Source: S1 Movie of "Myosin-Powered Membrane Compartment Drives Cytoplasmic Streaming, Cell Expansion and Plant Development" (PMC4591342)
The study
The authors ask how myosin XI motors and MyoB proteins, membrane-anchored receptors that bind these myosins, relate to particle movement and cytoplasmic streaming in plant cells. They transiently express tagged markers together with test proteins in Nicotiana benthamiana leaves and track individual objects.

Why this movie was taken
It belongs to the dominant negative tests, in which a piece of a myosin or of a MyoB is overexpressed to interfere with myosin-receptor binding. Leaf epidermal cells express N. benthamiana MyoB1-GFP (green), which marks the MyoB1 membrane compartment. Four panels, left to right, differ in the co-expressed protein: A, GUS (bacterial beta-glucuronidase, control); B, XI-K GTD (cargo-binding globular tail domain of myosin XI-K); C, MyoB1 DUF593 and D, MyoB2 DUF593 (myosin-binding domains). Confocal imaging, 2 days after infiltration; 20 frames per panel at 0.47 s per frame, about 9 s; the file has 151 frames, so images are repeated. Each field is 41.5 µm wide; scale bar length is not given. Coloured lines are probably tracks of individual objects (MTrackJ); the caption does not explain them.

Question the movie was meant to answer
How do MyoB1-GFP-labelled bodies move in each of the four conditions, and does movement differ from the control?

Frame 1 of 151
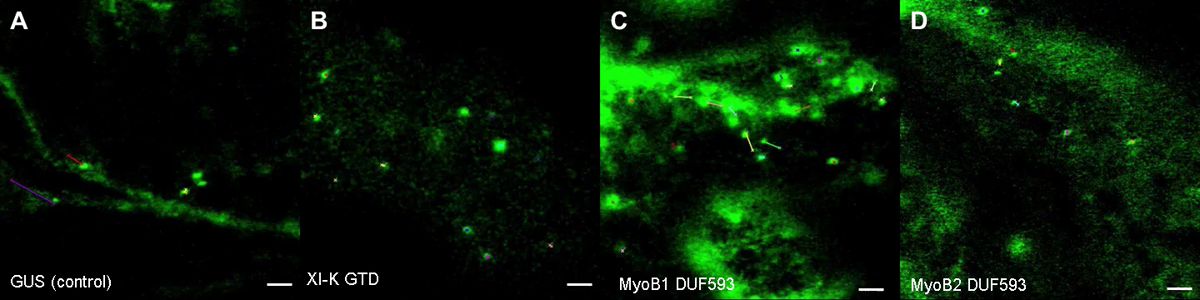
These are leaf epidermal cells, in which a large vacuole presses the cytoplasm into a thin cortical layer and strands. Other work shows that myosin XI motors walk along actin bundles there, each gripping cargo through its globular tail. MyoB receptors, anchored in the membrane of small compartments, bind that tail through DUF593; the moving compartments are thought to help drag the cytosol into streaming. Excess free GTD should occupy the receptors, and excess free DUF593 should occupy the motors, so either could uncouple compartment from motor. GUS should do neither.

In the control, MyoB1-GFP marks bodies roughly 1 µm across on or near two converging cytoplasmic strands, the likely transport routes, along with a diffuse haze that is probably cytosolic or unresolved membrane signal. With XI-K GTD and MyoB2 DUF593, bodies still form but lie scattered over a dim cortical layer. The MyoB1 DUF593 cell has much brighter, crowded cytoplasm with clumped label, perhaps from higher expression or a different focal plane, so brightness alone says nothing about motor binding.

One frame cannot show motion. If the lines are tracks, the longer ones in the control and some in MyoB1 DUF593 suggest displacement, whereas GTD and MyoB2 DUF593 bodies carry only point-like marks.

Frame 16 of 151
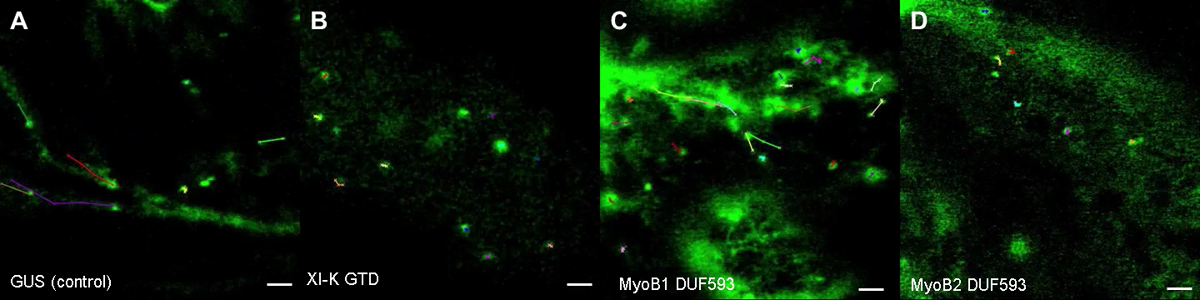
The control cell is carrying MyoB1-GFP bodies quickly along its strands. In roughly 0.9 s (two image steps), one body on the lower strand advances about 8 µm and its neighbour on the other strand about 5 µm. Two more follow behind them, all heading toward the strands' junction, while a group beside the strand barely moves. This fits myosin XI transport on similarly oriented actin bundles, although a body swept along by streaming cytosol would look much the same. Lines lengthen as bodies advance at their tips, supporting their reading as tracks.

With XI-K GTD and MyoB2 DUF593, bodies persist but only jiggle, mostly moving less than about 1 µm. Their compartments therefore survive without directed transport, as expected if receptors or motors are occupied.

MyoB1 DUF593 gives a mixed picture: several bodies slide along the bright strand at perhaps 3 µm/s, one jumps then stops, and others stay put. Motor coupling is probably only partly blocked in this cell, perhaps because competitor levels differ.

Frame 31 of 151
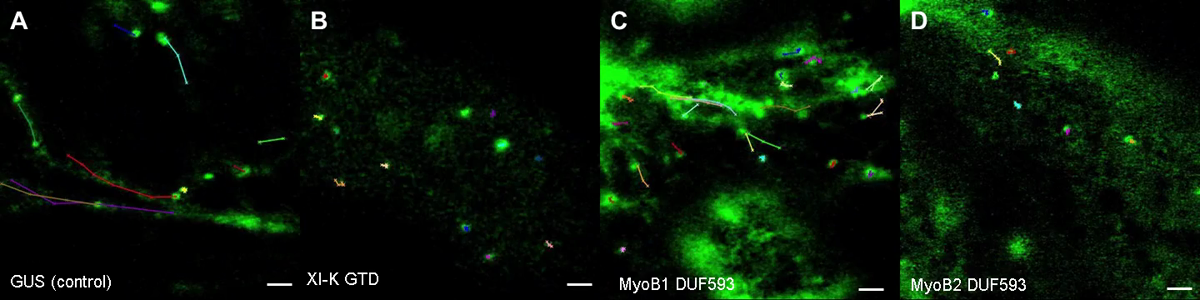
In the control, MyoB1-GFP bodies keep travelling the same way along both strands: two advance about 9 µm in roughly 0.9 s. A third covers 7-8 µm in one image step and is then lost, probably out of focus. A slower one on the side strand manages about 3 µm. One fast body arrives beside a stationary one, and a body away from the strands now runs about 7 µm in a different direction. Such neighbour-to-neighbour differences suggest individual attachment to actin tracks more than uniform sweeping by streaming cytosol, though local flow can vary.

In MyoB1 DUF593, one body that had just come into view away from the bright strand sets off at about 3.5 µm/s, another at the cell's far side runs out and back, and others slide along the strand, while many stay parked. Motor-driven movement is probably reduced but not abolished.

With XI-K GTD, bodies only jiggle in place. With MyoB2 DUF593 most do too, but one creeps just over 1 µm along a straight path. That is several-fold slower than control runs, so it fits near-complete uncoupling with some residual drift or pull.

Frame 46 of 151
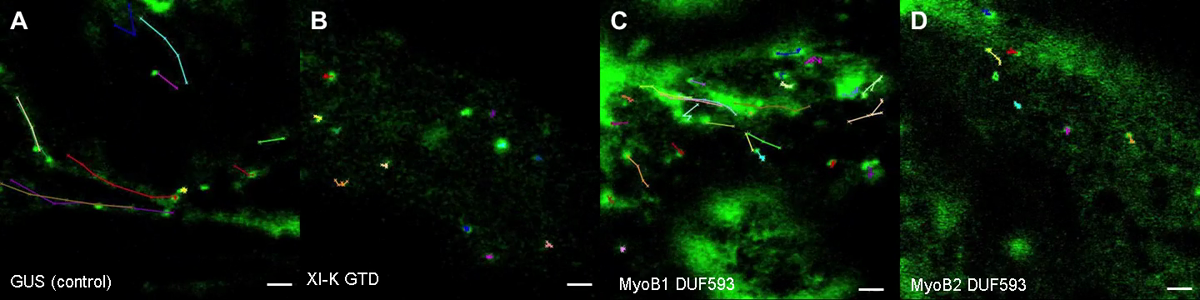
The control cell is still moving MyoB1-GFP bodies fast, but not uniformly. Over about 0.9 s, one body on the lower strand travels roughly 9 µm toward the junction, while another covers about 7 µm in one image step. The body that had reached its stationary neighbour now stays parked there, perhaps because it released its track or ran into other structures. On the side strand a follower closes on its slower leader. Away from the strands, one body turns sharply, and a newly visible one heads the same way as an earlier traveller, possibly along a shared actin route. Stops and unequal speeds favour individual motor engagement, though diffuse label on the main strand also redistributes in the travel direction, so bulk streaming probably contributes.

With MyoB1 DUF593, a few bodies make runs of about 3-5 µm while many remain parked, supporting partial inhibition. With XI-K GTD and MyoB2 DUF593, bodies still only jiggle within submicron distances, so their lack of transport is sustained.

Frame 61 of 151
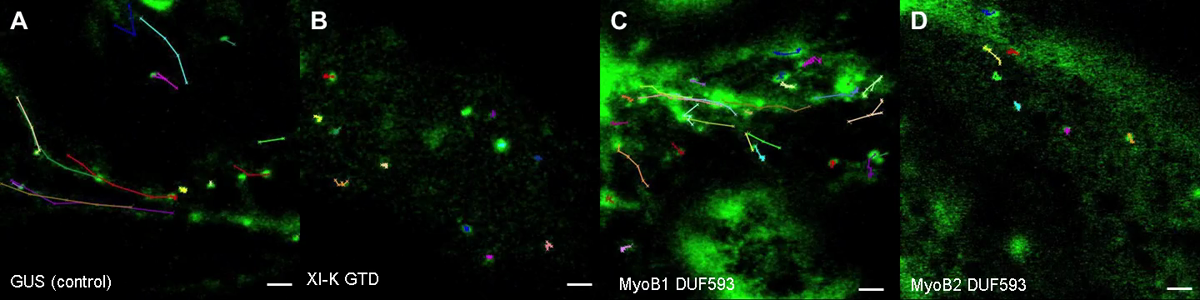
In the control cell, MyoB1-GFP bodies keep switching individually between running and pausing. On the side strand, the leader speeds up, covering about 2.5 µm in one image step and nearly 5 µm in the next. The follower that had been closing on it stays put. Adjacent bodies swapping roles on one strand is hard to explain by streaming alone and fits motors engaging and releasing actin. A body away from the strands moves about 2 µm and comes back, so it may be loosely held or switching between filaments of opposite polarity. Another on the far side of the junction shifts just under 2 µm and stops. On the lower strand, a body runs about 6 µm in one step.

With MyoB1 DUF593, one body slides about 3 µm along the bright strand, mostly in the second step. In that same step another emerges from the clumped label and moves about 4 µm along the strand's edge. Many neighbours remain parked, so inhibition still looks incomplete.

With XI-K GTD and MyoB2 DUF593, bodies again move only within submicron distances.

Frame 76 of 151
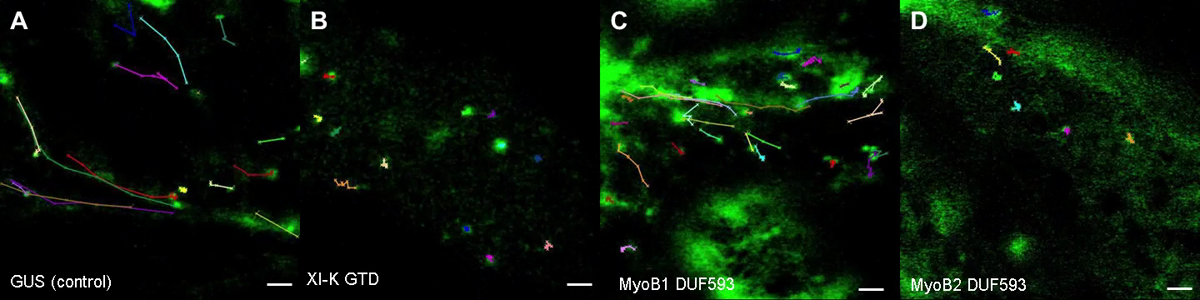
In the control, MyoB1-GFP bodies go on engaging and releasing transport independently. On the side strand, the leader covers about 5 and then 6.5 µm in successive image steps to reach the parked bodies near the junction, while its follower barely moves. On the main strand beyond the junction, another body appears to run nearly 6 µm the opposite way in one step before fading from focus. Uniform streaming would not carry bodies both ways, so mixed actin polarity or local backflow is likely. On the lower strand, a body creeps only about 1 µm. Away from the strands, one moves about 1.5 and then 4 µm, and another, nearly stationary for one step, abruptly runs about 3 µm on a new heading, probably on differently oriented actin.

With MyoB1 DUF593, one body leaves the edge of the clumped label and travels about 3 µm in 0.9 s, while most marked neighbours stay parked, so some myosin coupling probably survives.

With XI-K GTD, one body creeps a little over 1 µm along a zigzag path, with no sustained fast run. Other bodies there, and those with MyoB2 DUF593, move less than 1 µm.

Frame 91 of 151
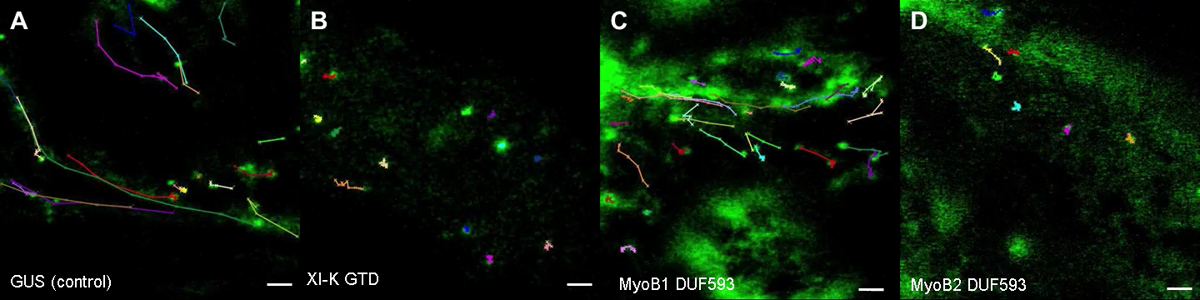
The control cell keeps selective, rapid transport: on the side strand the leading MyoB1-GFP body covers about 6 and then 5 µm in two image steps, passing parked bodies and continuing beyond the junction while its follower stays put. The parked bodies do not get swept along, so uniform streaming cannot explain the run. It fits a compartment whose myosins stay engaged along a continuous actin route. Away from the strands, one body follows a curved path for nearly 7 µm, and another joins the path of an earlier traveller, probably along the same actin bundle.

With MyoB1 DUF593, one of two adjacent bodies leaves for about 4 µm; a nearby one moves about 3 µm the same way, while another speeds up in the opposite direction. The clumped label on the strand also stretches and partly separates. Motor coupling clearly persists here, so inhibition is weak or patchy.

With XI-K GTD, the zigzag body creeps about 1 µm further in one direction, while its neighbours stay within submicron distances, as do bodies with MyoB2 DUF593.

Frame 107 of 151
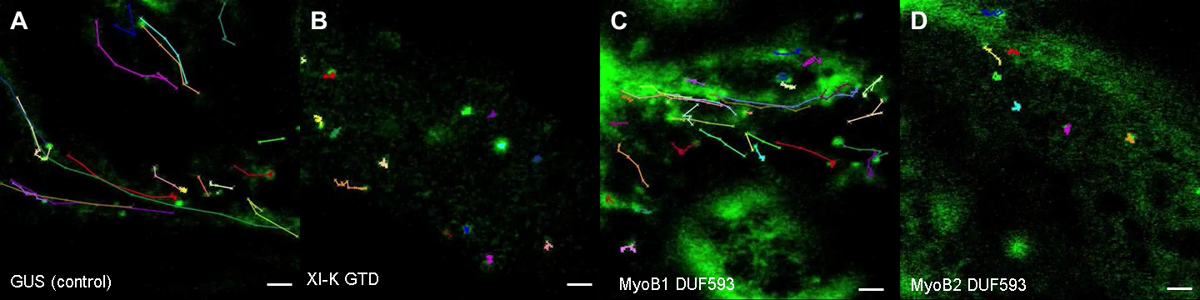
The control cell again shows MyoB1-GFP bodies going different ways in one region, which a single bulk stream cannot explain. The leader from the side strand runs more than 3 µm onward along the main strand in one image step, while a body near the junction retreats about 2.5 µm and then slows to about 1 µm or less. A newcomer now comes down the side strand in steps of about 2.5 and 4 µm and draws level with the long-parked follower, which shifts less than 1 µm. One body is thus transported past another that stays tethered or unengaged. Away from the strands, one body makes two steady steps of almost 4 µm alongside an earlier traveller's path, probably on the same actin bundle. Myosin XI engaging filaments of mixed polarity would fit; local backflow remains possible.

With MyoB1 DUF593, a track along the bright strand lengthens by about 6-7 µm in one step, then 2.5 µm. If the crowded label was followed correctly, that matches control speed, so surviving motors are not necessarily slow. Another body runs about 3 µm and disappears, while its neighbour shifts less than 1 µm.

With XI-K GTD, one body starts to creep, by nearly 1 µm, toward a neighbour. Other bodies there and with MyoB2 DUF593 only jiggle.

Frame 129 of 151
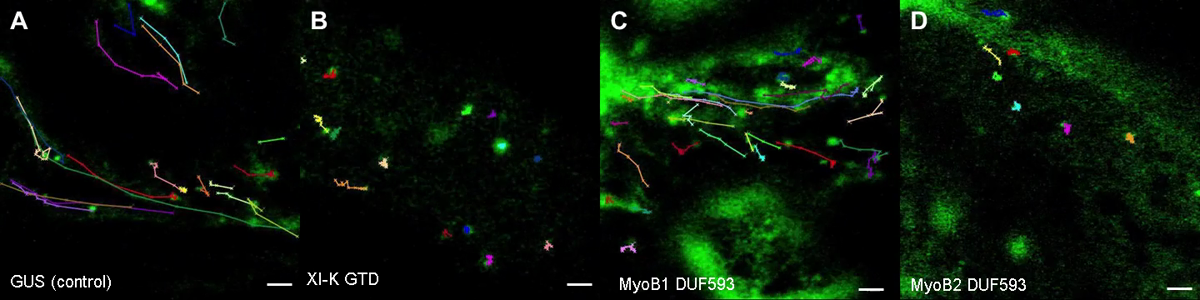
The MyoB1 DUF593 cell still supports sustained, directed transport. Over about 1.4 s, one MyoB1-GFP body leaves the brightest clump and runs along the strand for roughly 8 µm, in unequal steps of about 2.5, 4 and 2 µm. Below the strand, another body appears beside a parked one, then leaves it at about 3 µm per image step, following the same route in the same direction as the body that left there about 2.4 s earlier, while the parked one stays. Repeated departures along one path suggest a persistent actin route, with myosins still bound to some MyoB1, so this competitor seems to block only some coupling here.

In the control, a body on the lower strand advances about 4.5 µm toward the junction in the last step, and one near the junction, parked until then, runs about 4 µm the other way, onto the main strand beyond. The side-strand follower and the newcomer beside it only shuffle, so pausing alone does not indicate inhibition.

With XI-K GTD, one body creeps just over 1 µm to end beside a neighbour. Other bodies there and with MyoB2 DUF593 move less than 1 µm, and no fast run has appeared in either cell.

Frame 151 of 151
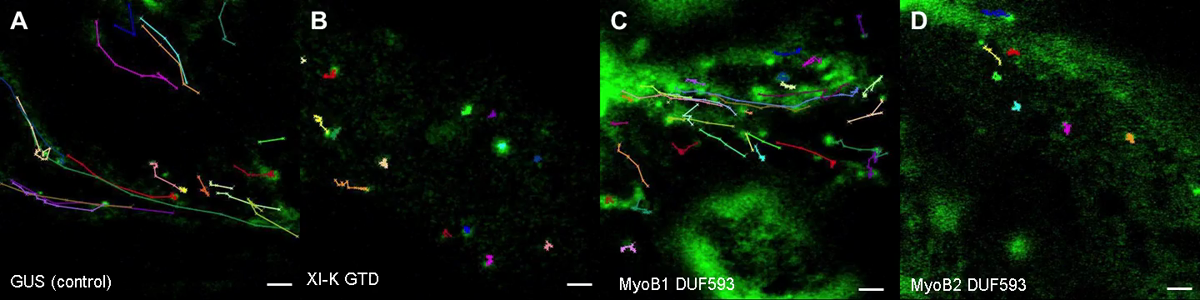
The cells end as they began: fast transport continues in the control and MyoB1 DUF593 cells but is absent with XI-K GTD and MyoB2 DUF593. In the single image step visible here, a control MyoB1-GFP body on the lower strand slows to about 2 µm, while the one that left the junction area appears to run another 4 µm or so into the diffuse label of the main strand. Parked neighbours stay put.

In MyoB1 DUF593, the body travelling below the strand keeps its heading and covers nearly another 4 µm, passing the point where its predecessor was lost and ending beside a second labelled body next to the strand. Larger neighbours shift only about 1 µm or less, so movement remains selective, as expected if myosin grips some compartments and not others.

With XI-K GTD and MyoB2 DUF593, bodies shift by less than 1 µm. Intact but nearly stalled compartments fit competition for MyoB-myosin binding, with MyoB1 DUF593 probably acting incompletely here. One cell per condition over 9 s cannot rank the competitors, and binding itself is not seen.

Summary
In these leaf epidermal cells, MyoB1-GFP marks compartments that myosin XI is thought to pull along actin, helping to drive streaming. In the control, bodies ran along cytoplasmic strands from the first second, often covering 4-9 µm in 0.5-0.9 s. Individuals paused, restarted and turned while neighbours stayed parked. At about 4 s, one on the main strand appeared to run nearly 6 µm against the prevailing direction. At about 5-6 s, another passed parked bodies and continued beyond the strand junction. This selectivity fits intermittent motor engagement better than uniform streaming, although flow probably contributes.

With MyoB1 DUF593, some bodies ran about 3-8 µm, while many stayed parked. Two left the same spot about 2.4 s apart and followed one route in the same direction. With XI-K GTD and MyoB2 DUF593, bodies remained intact but made no fast runs; most jiggled and a few crept several micrometres over 9 s. Blocked motor-receptor binding would explain this, but neither binding nor actin is visible.

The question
Control bodies move fast, in long runs with pauses. XI-K GTD and MyoB2 DUF593 bodies differ clearly, making only local fluctuations or slow creep. MyoB1 DUF593 bodies are mixed, with many parked but some running at speeds that overlap the control's, so inhibition is at most partial in this cell. The movie answers partly: the movements are clear in these fields, but one field per condition cannot establish a general effect or rank the competitors. Frames 16, 31, 91 and 107 show control transport; 76, 91 and 129 show persistence with MyoB1 DUF593; 31, 91 and 151 show the stalled or creeping conditions.

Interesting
1. Residual creep. One XI-K GTD body advances about 5 µm, zigzag at first, mostly by frame 91, and another moves over 2 µm late on. Two MyoB2 DUF593 bodies shift 3-4 µm in different directions, one mainly early and one gradually, while neighbours stay compact. Different directions argue against whole-field drift. Residual motors, actin movement or slow flow could cause this. I am confident of the displacement, not the cause. Longer tracking with labelled actin and latrunculin B would help.

2. Opposing travel and shared routes. Control bodies move oppositely near the junction (frames 69 and 99), and MyoB1 DUF593 bodies do so on separate paths (frame 91). Successive bodies can also reuse one path in one direction (frames 91 and 129 in MyoB1 DUF593). Mixed actin polarity or local backflow could explain the first, a lasting actin bundle the second. I am moderately sure of the movements, not of the tracks beneath. Imaging actin and an inert cytosolic tracer together would separate these.

3. Runners beside parked bodies. In both moving cells, adjacent bodies behave differently. They may carry different numbers of engaged myosins, or some may be tethered, perhaps to ER. I am confident of the contrast, not the mechanism. Co-imaging tagged myosin XI-K, actin and ER would test it.

